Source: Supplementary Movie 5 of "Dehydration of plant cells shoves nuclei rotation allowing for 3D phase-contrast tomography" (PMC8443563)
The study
The authors let living onion epidermal cells lose water slowly between glass slides (20 °C, 35% humidity). They film them by label-free digital holographic microscopy and test whether views of a nucleus over time can be used for 3D phase-contrast tomography.

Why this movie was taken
It illustrates the image analysis for one nucleus. Top left: image contrast of the whole recording (blue data, red fit); black lines mark the interval analysed, magenta line plasmolysis of the surrounding cell. Top middle: phase map (grey, radians; axes in µm) with the nucleus boxed. Top right: the boxed region (36.6 µm wide), red ellipse outlining the nucleus; below it, the nucleus cut out, centred and turned so its major axis is horizontal (blue line, minor axis). Other panels plot minor axis length, a computer-simulated ellipsoid (green, not real data) with its projection, and angles. Holograms every 6 min; printed clock 90 to 240 min. Parts of the movie show simulation or calculation, so playback is not uniform in time.

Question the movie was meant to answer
How does the nucleus's outline change over time, and can its rolling angle be estimated from this?

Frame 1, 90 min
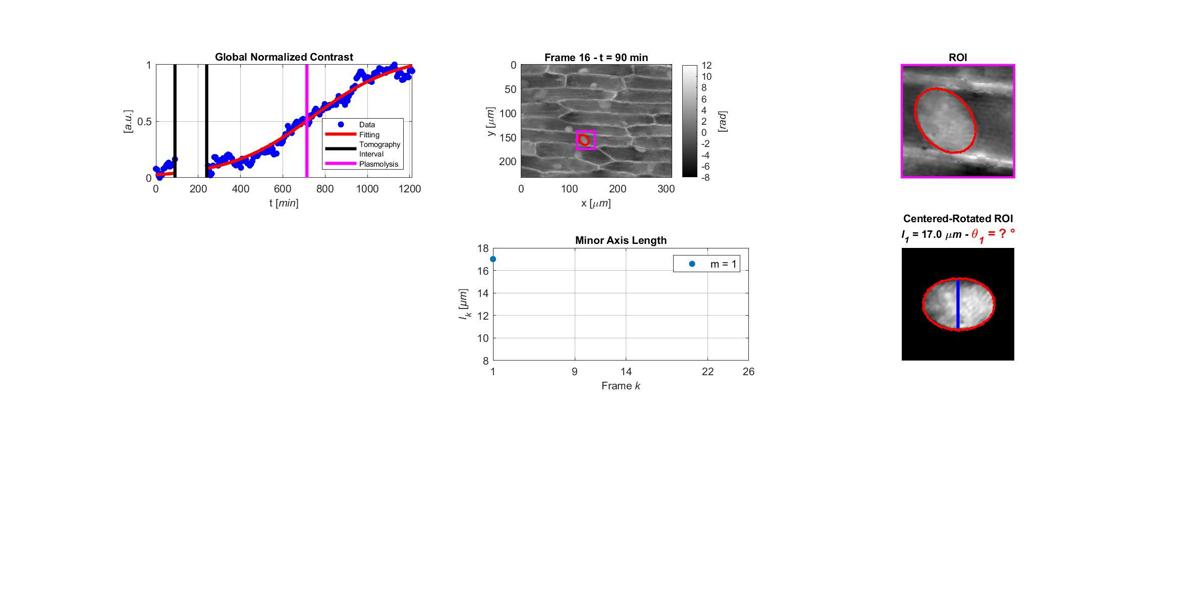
Each onion epidermal cell is mostly a large vacuole, with its cytoplasm squeezed into a thin layer against the wall and into strands that cross the vacuole. Turgor presses the protoplast against the wall. The nucleus sits in that cytoplasm, and in plant cells generally actin and myosin position it, while streaming can push or turn it. Nothing is labelled: phase reports refractive index multiplied by thickness, so the nucleus, dense with protein and nucleic acid, stands out against the watery vacuole.

Slow drying should draw water from the wall and then from the vacuole, lowering turgor. The experiment asks whether the nucleus rolls enough during this early stage to show its different sides.

At 90 min the tissue still looks hydrated: the long, brick-like cells keep their outlines, global contrast is near its minimum, and this cell's plasmolysis is marked only at about 700 min. The nucleus is a smooth oval lying oblique to the cell's long axis, between the bright bands bordering the cell. Its minor axis is 17.0 µm and its major axis roughly 23 µm. Patchy phase inside probably reflects chromatin and nucleoli. One projection cannot separate true shape from tilt, so the rolling angle is still unknown.

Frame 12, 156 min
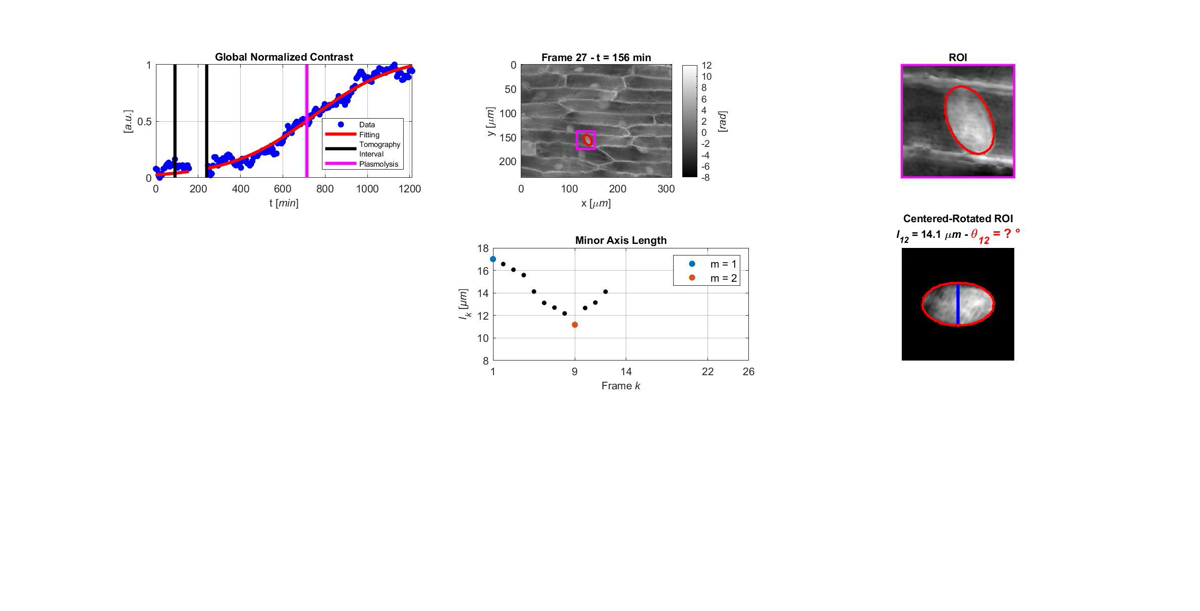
The nucleus appears to be rolling about its own long axis. Its minor axis falls from 17.0 to about 11.2 µm at 138 min, fastest around 108–120 min, then recovers to 14.1 µm by 156 min, while its major axis stays near 23 µm. A flattened body turning from its broad face toward its edge and back would do this. The phase of the nucleus above the vacuole rises from about 2.7 to 4.6 rad as it narrows and falls to 3.5 rad as it widens. Its phase summed over its area therefore changes little, as expected if the same material is seen along a longer path.

Drying alone fits poorly: continuing water loss should not reverse, and global contrast stays low with no protoplast withdrawal visible. A reversible squeeze remains possible, because it too would keep the summed phase.

The nucleus also drifts about 8 µm along the cell, and its long axis swings roughly 15° more crosswise. Actomyosin or streaming probably drives this, but neither is visible. The width alone cannot tell whether the nucleus continued past its edge or rocked back. Its internal pattern helps: at 144 min it still resembles the 126 min view of the same width, and is not mirrored, which favours rocking back.

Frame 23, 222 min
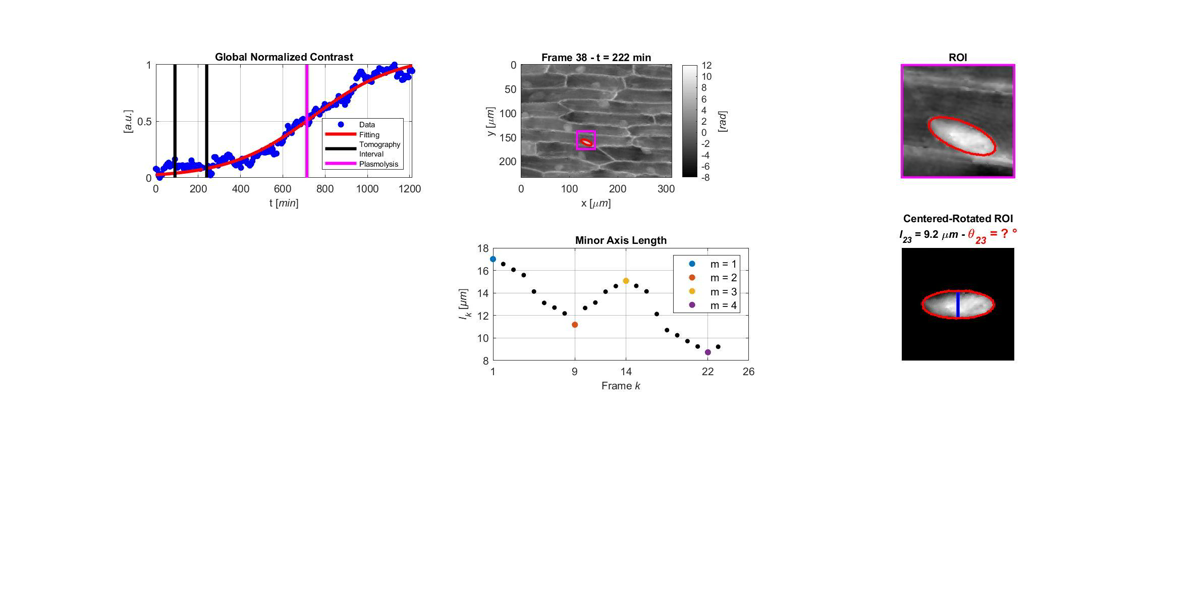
The nucleus goes through a second broad-to-narrow change, which strengthens the case for rolling about its long axis. Its minor axis peaks at 15.1 µm at 168 min, falls fastest between 180 and 192 min, and reaches about 8.7 µm at 216 min. It is 9.2 µm at 222 min, a rise of one measurement step and too small to call a reversal. The fitted outline keeps the same 23.4 µm length throughout, but the nucleus itself now measures about 21–22 µm, so it may also have tilted slightly.

The two cycles do not match, since both the peak and the trough are lower this time. The 11.2 µm minimum at 138 min was therefore not its narrowest profile: the first turn may have stopped short of edge-on, the nucleus may have tilted, or it may have thinned slightly.

During the fast narrowing, the nucleus pivots about the end nearest one side wall. Its other end sweeps down about 10 µm, so its long axis swings from crosswise to nearly along the cell, and it settles beside that wall. A flattened nucleus moving in the thin cytoplasm from the upper or lower wall onto the side wall would turn its edge to the viewer in this way, probably drawn by actomyosin or streaming. Its internal pattern changes abruptly between 180 and 186 min, so it probably turned or tilted more there than its width shows, unless its contents shifted. Its phase rises to about 6.5 rad, which cannot exclude a sideways squeeze that thickens it. Global contrast stays low, so severe drying is unlikely.

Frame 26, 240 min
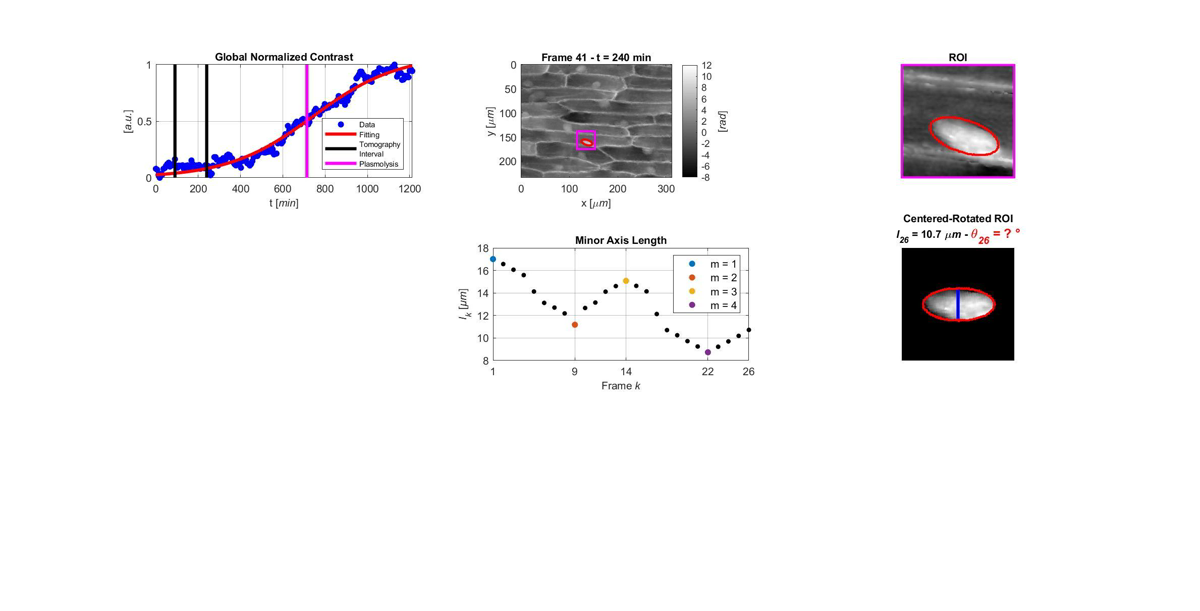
The nucleus now turns back toward a broader face, probably by continuing to roll about its long axis. Its minor axis rises steadily from 9.2 to 10.7 µm, about 0.5 µm every 6 min, which confirms that the small rise at 222 min was the start of a reversal after the 8.7 µm minimum at 216 min. Its own length stays about 21–22 µm, and the regained width again argues against one-way shrinkage from water loss.

If the nucleus is a rigid body with extreme widths of 17.0 and 8.7 µm, it is now roughly 25° from edge-on. Width alone cannot give the direction of roll. Its internal pattern at 228–240 min closely resembles that at 192–204 min, when it had the same widths, and is not mirrored. This favours rocking back over passing its edge, although overlying cytoplasm that stayed still could contribute because the nucleus barely moved.

This time the nucleus stays beside the side wall, with little drift or swing of its long axis. Rolling therefore need not accompany travel along the cell, perhaps because local cytoplasmic forces twist the nucleus in place. The protoplast shows no withdrawal from the wall.

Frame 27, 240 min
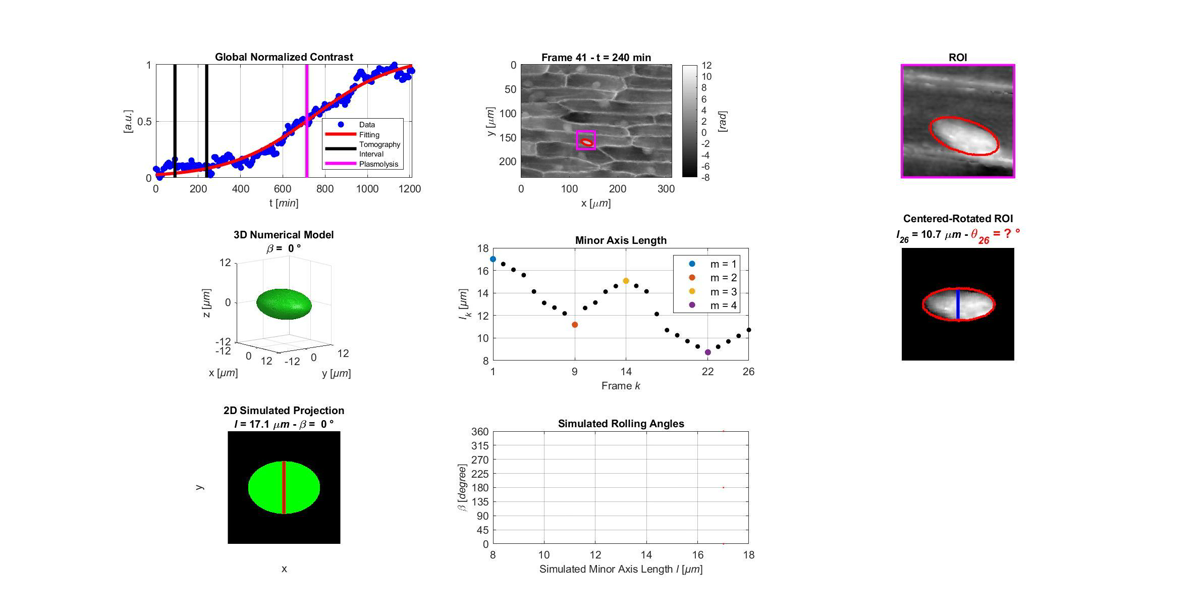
The nucleus has not changed: the clock stays at 240 min, and its minor axis is still 10.7 µm. What has been added is a simulated ellipsoid, a calculation rather than an observation, shown before rolling (β = 0°). Its projection is 17.1 µm wide and about 23 µm long, matching the nucleus at its broadest, and it looks roughly 9 µm thick, near the 8.7 µm minimum.

The model thus treats the nucleus as a rigid, flattened body. That is plausible, since plant nuclei are often flattened in the thin cytoplasm between vacuole and wall, but it rules out squeezing or swelling by assumption.

If pure rolling holds, my estimate puts the nucleus about 60° from its broad face at 138 min and about 30° at 168 min. It would then have reversed at both times, which favours rocking over steady rotation there. At the 216 min edge, width alone leaves the direction ambiguous, and only the internal pattern speaks for rocking back.

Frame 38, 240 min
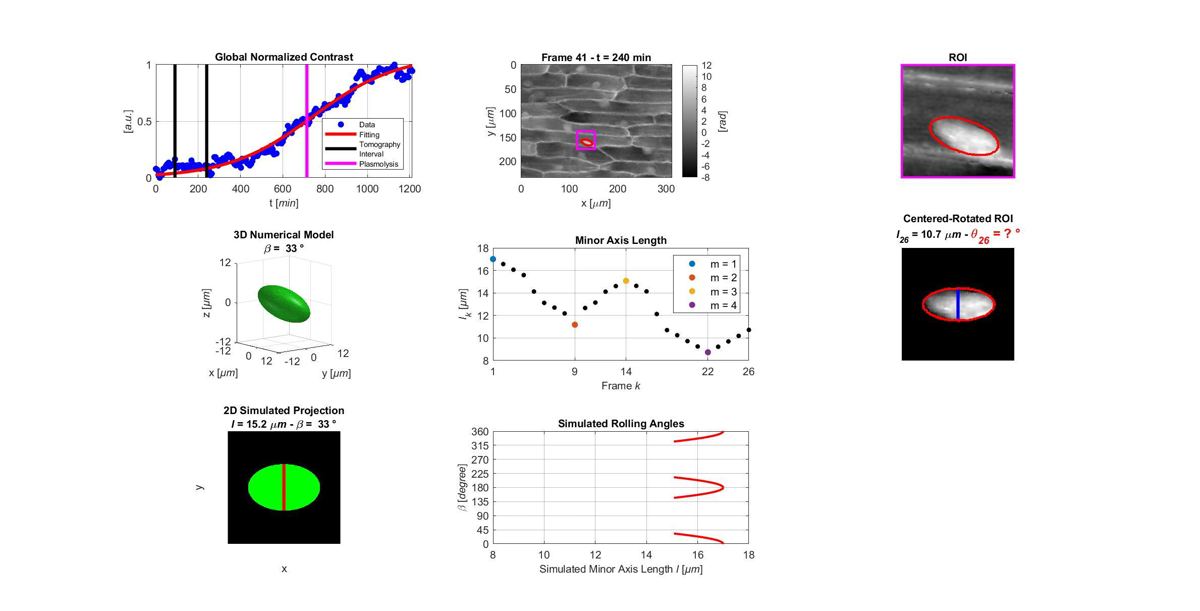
The nucleus has not changed: the clock remains at 240 min and its minor axis at 10.7 µm. Only the simulated ellipsoid rolls, from β = 0° to 33°, showing what a rigid, flattened nucleus would look like as it turned about its long axis.

Near its broad face, such a nucleus would hide its rolling. The model loses only 0.3 µm of width in the first 12° but about 1.9 µm by 33°, with its length unchanged. The real nucleus's slow early narrowing after 90 min therefore need not mean slow rolling: by this curve it had probably turned nearly 30° by 108 min. The simulated 15.2 µm at 33° also supports my earlier estimate of about 30° for the 15.1 µm peak at 168 min, if the nucleus kept its shape.

Each width already fits four mirror-related angles, so the order of views over time must decide between them. The model cannot test whether cytoplasmic forces turned the nucleus or squeezed it.

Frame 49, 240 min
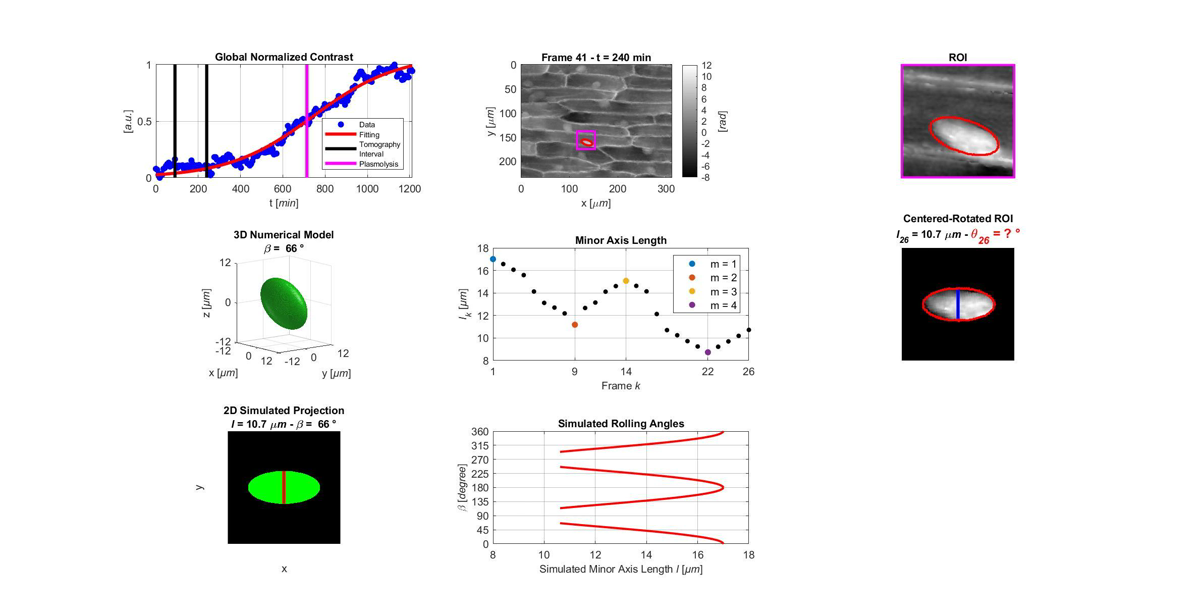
The nucleus has not changed: the clock stays at 240 min and its minor axis at 10.7 µm. Only the simulated ellipsoid rolls, from β = 33° to 66°, and it narrows steadily from 15.2 to 10.7 µm without shortening.

In this range a rigid nucleus would lose about 0.14 µm of width per degree, so changes in its width track its rolling well. By this curve, the real nucleus turned roughly 1.5–2° per minute between 108 and 120 min, then slowed to under 1° per minute before its 11.2 µm minimum, which corresponds to about 62°. Slowing before turning back fits rocking, perhaps as cytoplasmic forces came into balance, though a fading squeeze could look similar. Its second fast narrowing, at 180–192 min, gives about 2° per minute.

The model now matches the nucleus's width at 240 min, supporting my estimate of about 25° from edge-on, but the mirror-related angles still hide the direction of roll.

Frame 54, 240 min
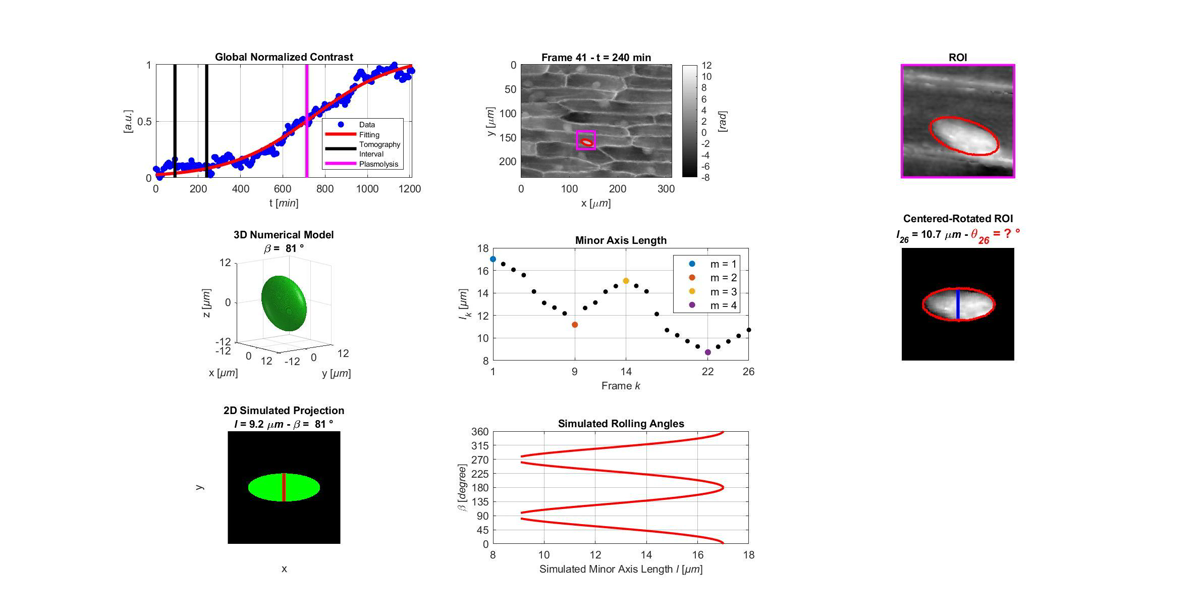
The nucleus has not changed: the clock stays at 240 min and its minor axis at 10.7 µm. Only the simulated ellipsoid rolls, from β = 66° to 81°, narrowing from 10.7 to 9.2 µm.

Close to its edge, a rigid nucleus would begin to hide its rolling again. The model loses about 0.12 µm per degree up to 75°, but only about 0.07 µm per degree from there to 81°. By this curve, the 9.2 µm nucleus at 222 min was about 9° from edge-on, reaching about 24° by 240 min.

The real nucleus narrowed and widened around 216 min in equal 0.5 µm steps, but every measured width is a multiple of about that step. The nucleus could therefore have slowed and turned back near its edge, or passed through it, without the widths showing which. The edge is where its outline says least about direction, so only its internal views can help there.

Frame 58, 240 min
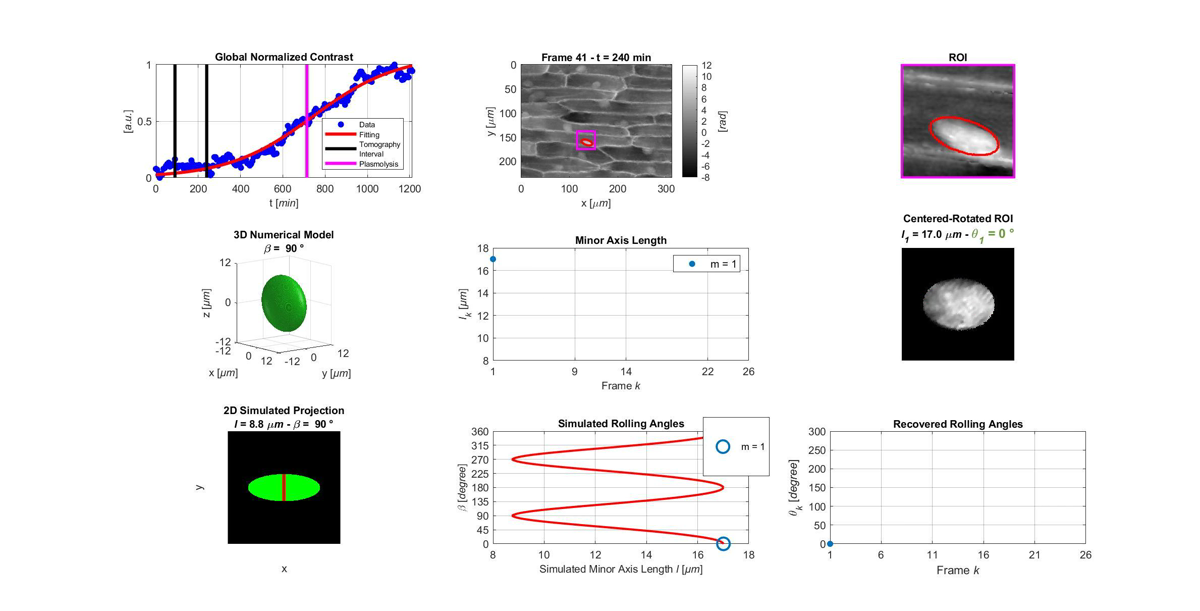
The living nucleus has not changed: the phase map still stands at 240 min, and the cut-out nucleus has only returned to its first view, from 90 min, 17.0 µm wide. The analysis calls this broad face 0°, a chosen reference that assumes the nucleus then lay flat to the viewer.

The simulated ellipsoid completes its quarter turn, narrowing from 9.2 µm at 81° to 8.8 µm at both 87° and 90°, so a real nucleus could roll several degrees around its edge unnoticed. Its limits match the nucleus's own extremes, but the model was probably sized from them, so that agreement is not independent support for a rigid shape.

The empty angle plot extends to 300°, leaving room for continuous rolling, whereas I favoured rocking. Continuous rolling would require the nucleus to jump roughly 60–70° within single 6 min gaps near 138 and 168 min, several times its fastest estimated pace, unless tilting or deformation blurred its true extremes.

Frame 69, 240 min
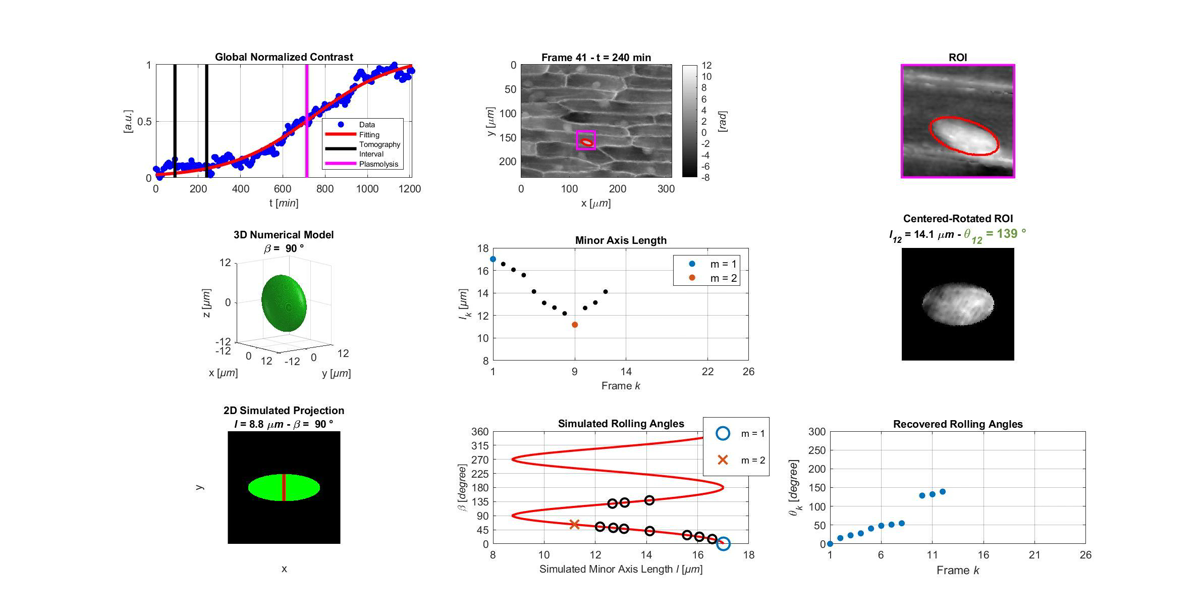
The living nucleus is not observed further here; its 90–156 min views are replayed and given rolling angles. The analysis has it roll onward through its edge, from 0° to 55° by 132 min, then 129° at 144 min and 139° at 156 min. Its early pace agrees with mine: about 28° at 108 min, and fastest from there to 120 min.

The direction, however, is assigned at the 138 min minimum, which marks the turning point but receives no angle. The nucleus would have to turn 74° in 12 min, about 6° per minute, although it moves under 1° per minute on either side. A burst of streaming might do this, but rocking back, with mirror angles of 51° and 41°, needs no jump.

The internal views also favour rocking. The nucleus shows similar patterns at 126 and 144 min (both 12.7 µm) and at 114 and 156 min (both 14.1 µm), and they are not mirrored. A flattened nucleus that had rolled through its edge would show largely different patterns, some of them mirrored. The pattern travels with the nucleus as it drifts along the cell, so it belongs to the nucleus and not to still cytoplasm above it. A reversible squeeze would also keep it.

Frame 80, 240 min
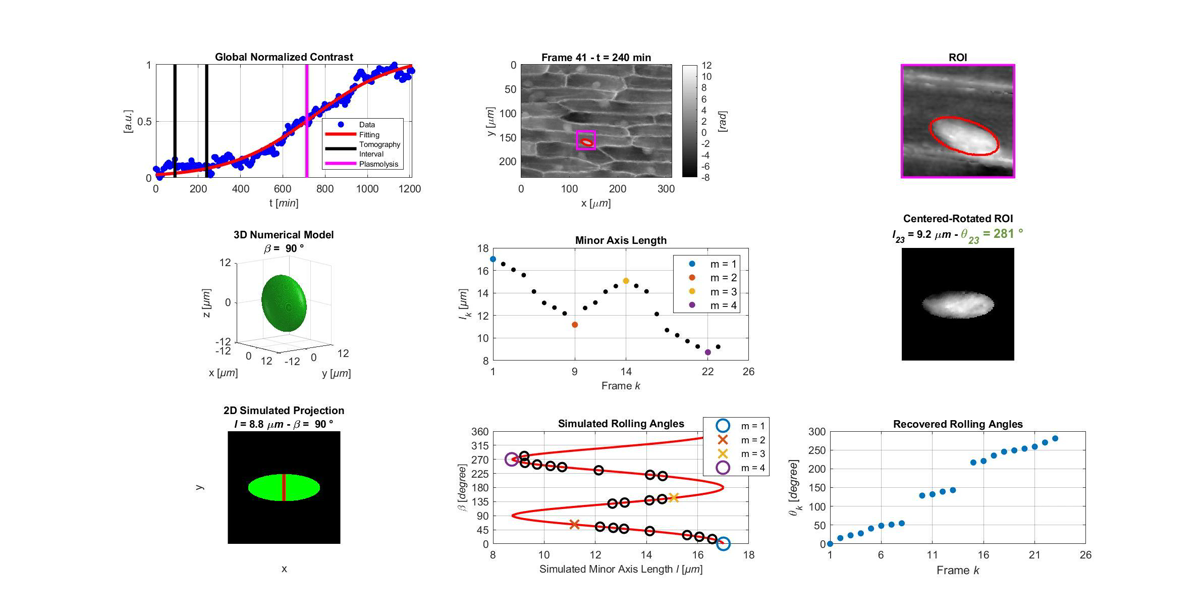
The living nucleus is still not observed beyond 240 min; its 162–222 min views are replayed, and the analysis has it roll on from about 143° to 281°. It assigns no angle to the 15.1 µm peak at 168 min, so the nucleus must jump about 74° between 162 and 174 min, repeating the problem at 138 min. Rocking back again needs no jump, and the 162 and 174 min views are nearly alike.

The angle of 221° at 180 min gives a stricter test. It lies half a turn from the assigned angle at 114 min, so a rigid nucleus should then show the mirror image of that view, with the same 14.1 µm width. The nucleus does not: its 180 min view is no closer to the mirror image than chance, and it still resembles the view at 156 min, although chromatin movement over the hour could blur the comparison.

The sharpest change of view comes between 180 and 186 min, where the analysis allows only about a 15° turn, as the nucleus pivots onto the side wall. Around 216 min the nucleus needs no jump, since 259°, 270° and 281° are one measurement step apart in width. Fixing the narrowest view at 270° does not show that it passed its edge.

